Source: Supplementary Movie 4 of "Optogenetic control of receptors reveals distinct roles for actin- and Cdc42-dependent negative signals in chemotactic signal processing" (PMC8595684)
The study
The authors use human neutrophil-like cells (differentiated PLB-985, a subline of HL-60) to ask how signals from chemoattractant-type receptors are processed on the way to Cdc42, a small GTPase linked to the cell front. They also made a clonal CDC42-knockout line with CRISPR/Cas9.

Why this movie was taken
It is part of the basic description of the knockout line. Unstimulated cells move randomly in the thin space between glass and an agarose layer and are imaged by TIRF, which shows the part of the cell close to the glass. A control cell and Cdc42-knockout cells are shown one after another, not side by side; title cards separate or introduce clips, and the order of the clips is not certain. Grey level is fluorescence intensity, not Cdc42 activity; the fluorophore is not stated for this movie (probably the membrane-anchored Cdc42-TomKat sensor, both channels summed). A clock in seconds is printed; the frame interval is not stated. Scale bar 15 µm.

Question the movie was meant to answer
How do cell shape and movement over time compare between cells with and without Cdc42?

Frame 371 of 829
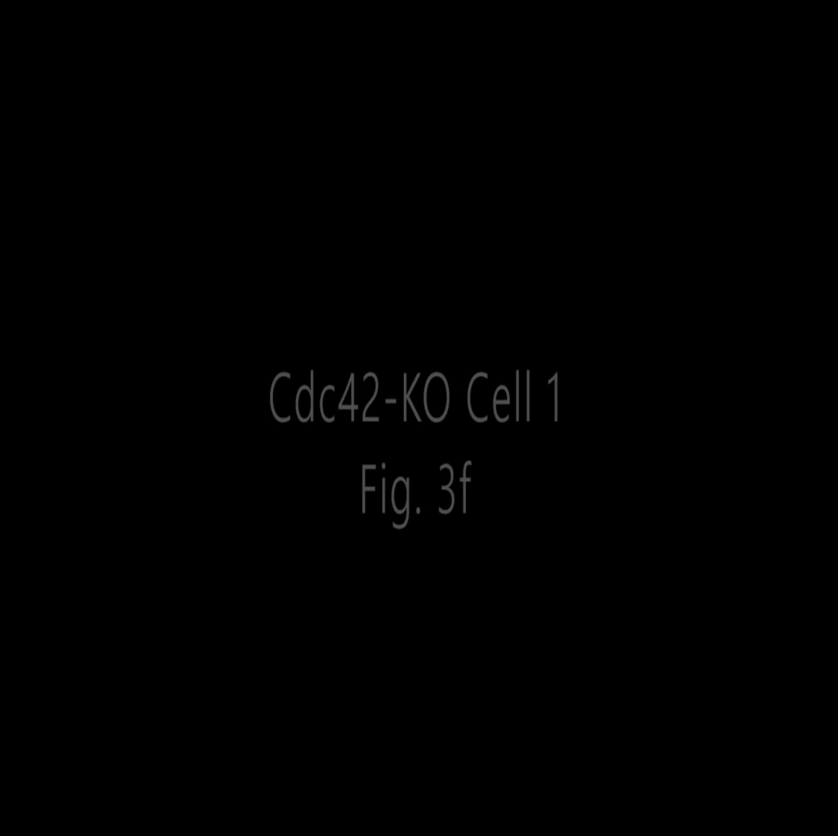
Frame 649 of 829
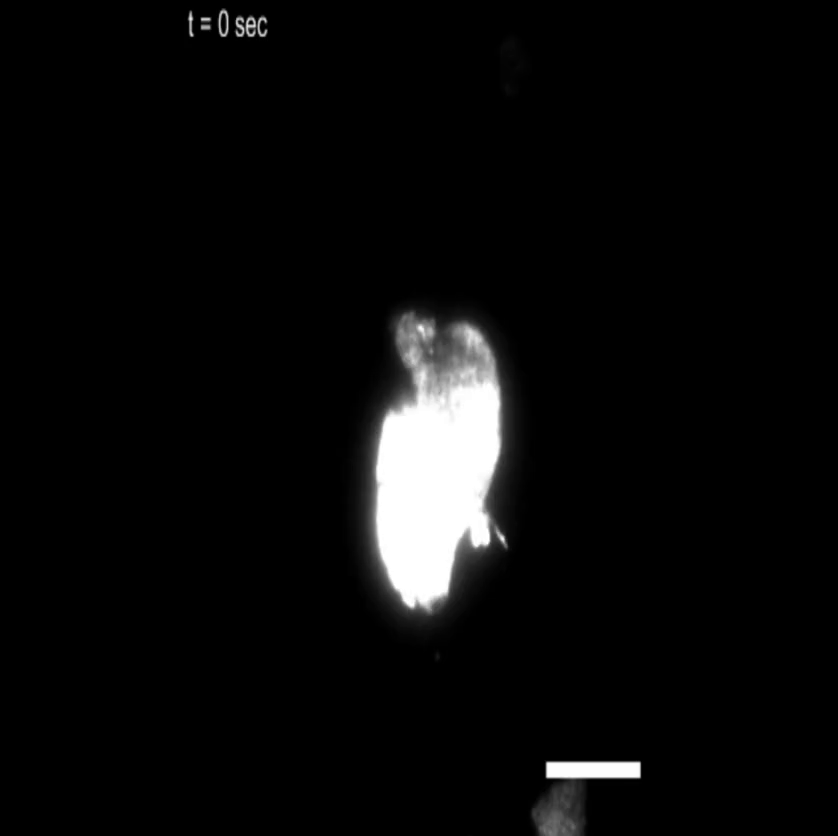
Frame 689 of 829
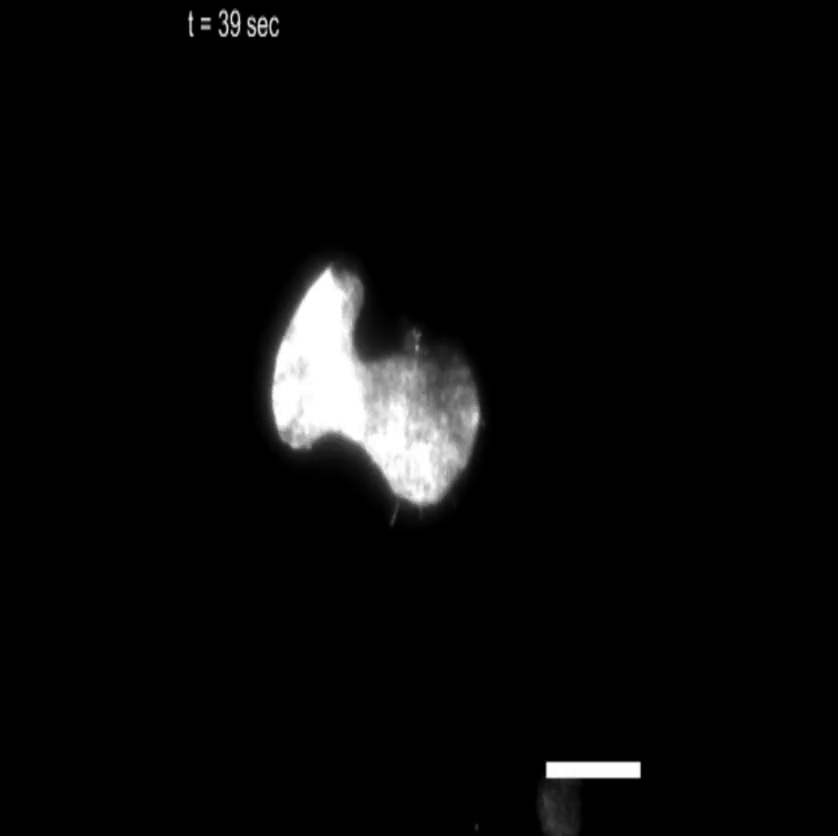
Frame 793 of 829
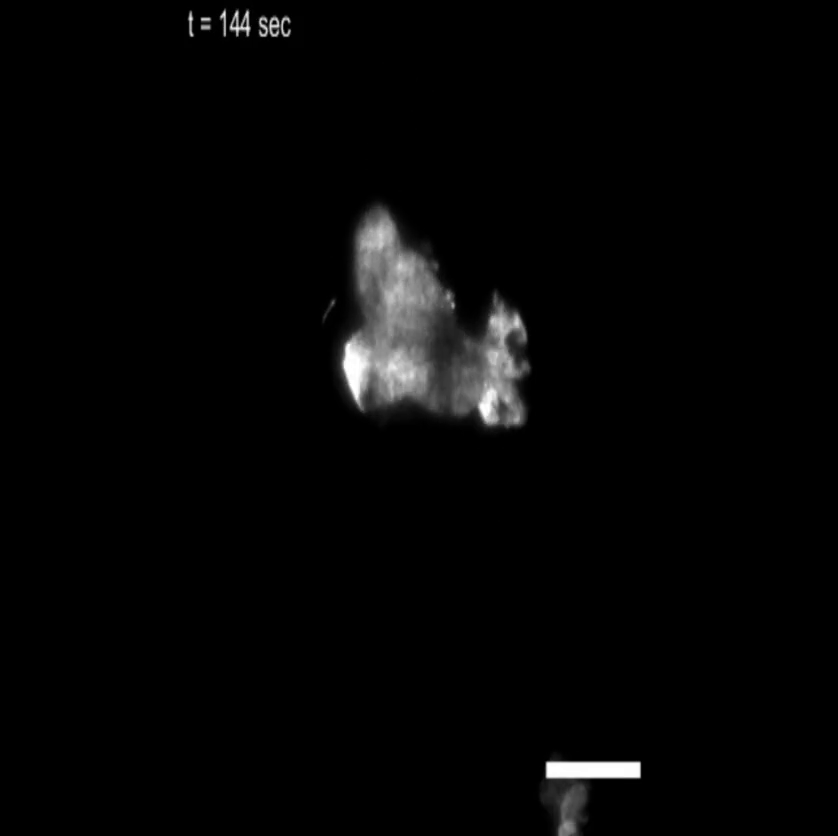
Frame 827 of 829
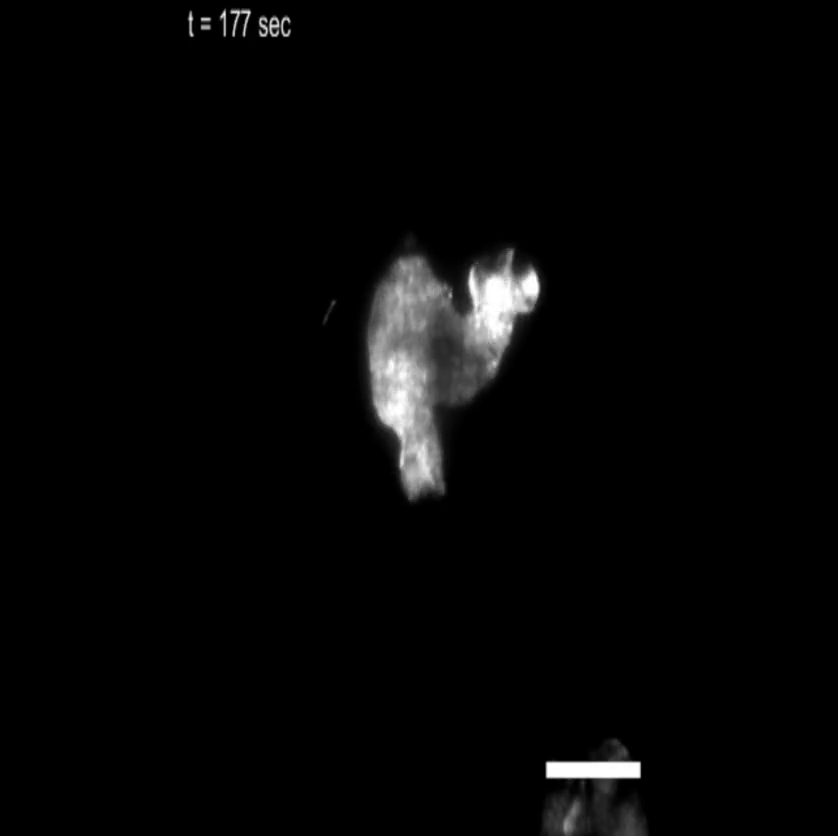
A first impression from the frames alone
Two late fronts are preceded by rounded, faint domes. Seen: at 129 s the flank bears a small rounded lobe with a dim interior and brighter rim. At 144 s this side is a bright crescent. At 153 s a second faint dome lies at the lower margin beside a bright spot, and by 177 s an evenly grey arm occupies that margin. Established: blebs are rounded membrane bulges that actin fills later, and confined neutrophils can use them. Inference: these protrusions may start as blebs, or as thin veils slightly off the glass, and then convert to contacting lamellipodia. If so, Rac-driven lamellipodia are not the only front-making process in this cell. The control's main edge in the frames shown is broad and has no such dome.

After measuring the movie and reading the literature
Dim pockets inside some new cell fronts
In one neutrophil-like cell lacking Cdc42, three late protrusions each briefly showed a dim pocket inside a brighter rim that brightened within about 3 seconds; this may be a cell sheet settling onto the glass, but the cause is untested and a small similar loop appears in the only control cell.

The tests that would decide between blebs and sheets (actin marker, membrane height, myosin or Arp2/3 inhibition, faster imaging, many controls) cannot be run on these movies. The cause below is therefore inference.

Neutrophils advance by actin-filled sheets or, when squeezed, by blebs. The first reader saw faint domes before two late fronts in one Cdc42-knockout cell and suggested blebs. Dim regions are real in 3 of 3 late protrusions I measured there, but only 2 of 3 were dim from the start, and only 1 of the reader's 2. The clip has 60 images 3 s apart. It is squeezed horizontally about 1.8-fold against Fig. 4, so 'rounded' is unreliable.

The flank protrusion begins as a bright nub at 123 s; a dim pocket follows at 129-135 s, 0.41 of body brightness against a rim of 1.34, rising to 1.44 by 138 s, at a point that was already dim margin. The lower one is dim first: 0.02 at 147 s, 0.41 at 153 s, 1.35 at 156 s. But those pixels are vacated by 174 s, so the final arm is not simply that dome filled in. A third pocket at the arm tip reads 0.23 at 171 s and 1.17 at 174 s.

Similar loops occur by eye in 3 of 4 knockout cells over Movies 4 and 5, and in the 1 control cell (69-72 s), against the reader's statement that the control has none. Not every loop fills: the one at 84-90 s in the same cell mostly withdrew. Dim-first area was proportionally highest in the control (18% against 7-15%), and each detector missed cases visible by eye. Nothing supports a knockout effect.

Best explanation (about 55%): thin lamellae touch down along a rim, then flatten. HL-60 pseudopods are known as interleaved lamellae with uneven contact (PMC5614560). Blebbing (about 25%) fits the two dim-first protrusions and their sequence along the margin, resembling confined WAVE-null HL-60 cells (PMC6805013). TIRF brightening reports contact, not actin entry, so it separates neither, and nothing here bears on Rac.

In the parts searched, the paper reports multiple unstable fronts and tethers, not pockets; this cell is not in Fig. 4. Multiple pseudopods after Cdc42 depletion are known in PLB-985 (PMC11795228). What remains is a small, real, probably ordinary contact effect in a few cells.

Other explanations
1) Blebs that later become contacting fronts, possibly travelling along the edge (inference, about 0.25). For: 2 of 3 late protrusions are dim first; three pockets follow one another along neighbouring margin (about 129, 153, 171 s); confined WAVE-null dHL-60 cells use travelling blebs (PMC6805013). Against: 1 of 3 starts bright; no abrupt jump in edge advance, though 3 s frames could miss one. Brightening in TIRF reports membrane contact, not actin, so it favours neither.
2) Macropinocytic cup or ruffle closing round fluid (about 0.12). For: bright-rimmed loops, frames 727-733. Against: no vesicle seen to pinch off, by eye only.
3) Display, compression or saturation artefact (about 0.05). The squeeze changes roundness and saturation touches the crescent; but pockets are several um2 and change over consecutive images.
4) A knockout-specific effect: not testable. One control clip, 20 usable frames in a check after saturation, and it contains a loop.

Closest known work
Nearest: PMC5614560 (opened, passages): HL-60 pseudopods are thin lamellae and rosettes, described as differing from blebs, with uneven, moving ventral contact in TIRF/RICM. Same: HL-60-type cells, sheets meeting the TIRF plane. Different: no Cdc42 loss or agarose in the passages read.
PMC6805013 (opened, passages): confined WAVE-null dHL-60 cells advance by serpentine, Rac-associated blebs with actin left behind. Same: confined HL-60, extension along the margin. Different: WAVE loss, chemoattractant, utrophin in confocal; Cdc42/WASP raised only as a question.
PMC11795228 (opened, passages): Cdc42 depletion in PLB-985 gives multiple pseudopods; no bleb passage returned.
PMC12140350 (abstract only): bleb-based migration of confined neutrophils.
Left as new: only that such pockets are seen, and fill, in a few Cdc42-knockout cells under agarose. No mechanism is new.

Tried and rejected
Permissive pocket detector: KO2 50, KO1 20, T1 84, T2 52, control 0. It also picks up notches and debris and misses the control loop visible by eye, so the control zero is not evidence of absence. Strict enclosed-pocket detector: control 2 in 34 frames, KO2 4 in 58, T1 5 in 58 (some not pockets), KO1 0, T2 0; it misses the target protrusions and KO1's loop. Per frame it is no lower in the control. Dim-first gained area: control 97.5 of 535 um2 (18%), KO1 178 of 1195 (15%), KO2 117.5 of 1029 (11%), T1 137 of 1937 (7%), T2 222 of 1749 (13%): highest in the control, against any knockout excess, though edge blur and brightness inflate it. First protrusion-2 point fell outside the cell, redone in a check. Two of three kymograph lines were misplaced, not used. Two detector runs crashed on a blank frame.

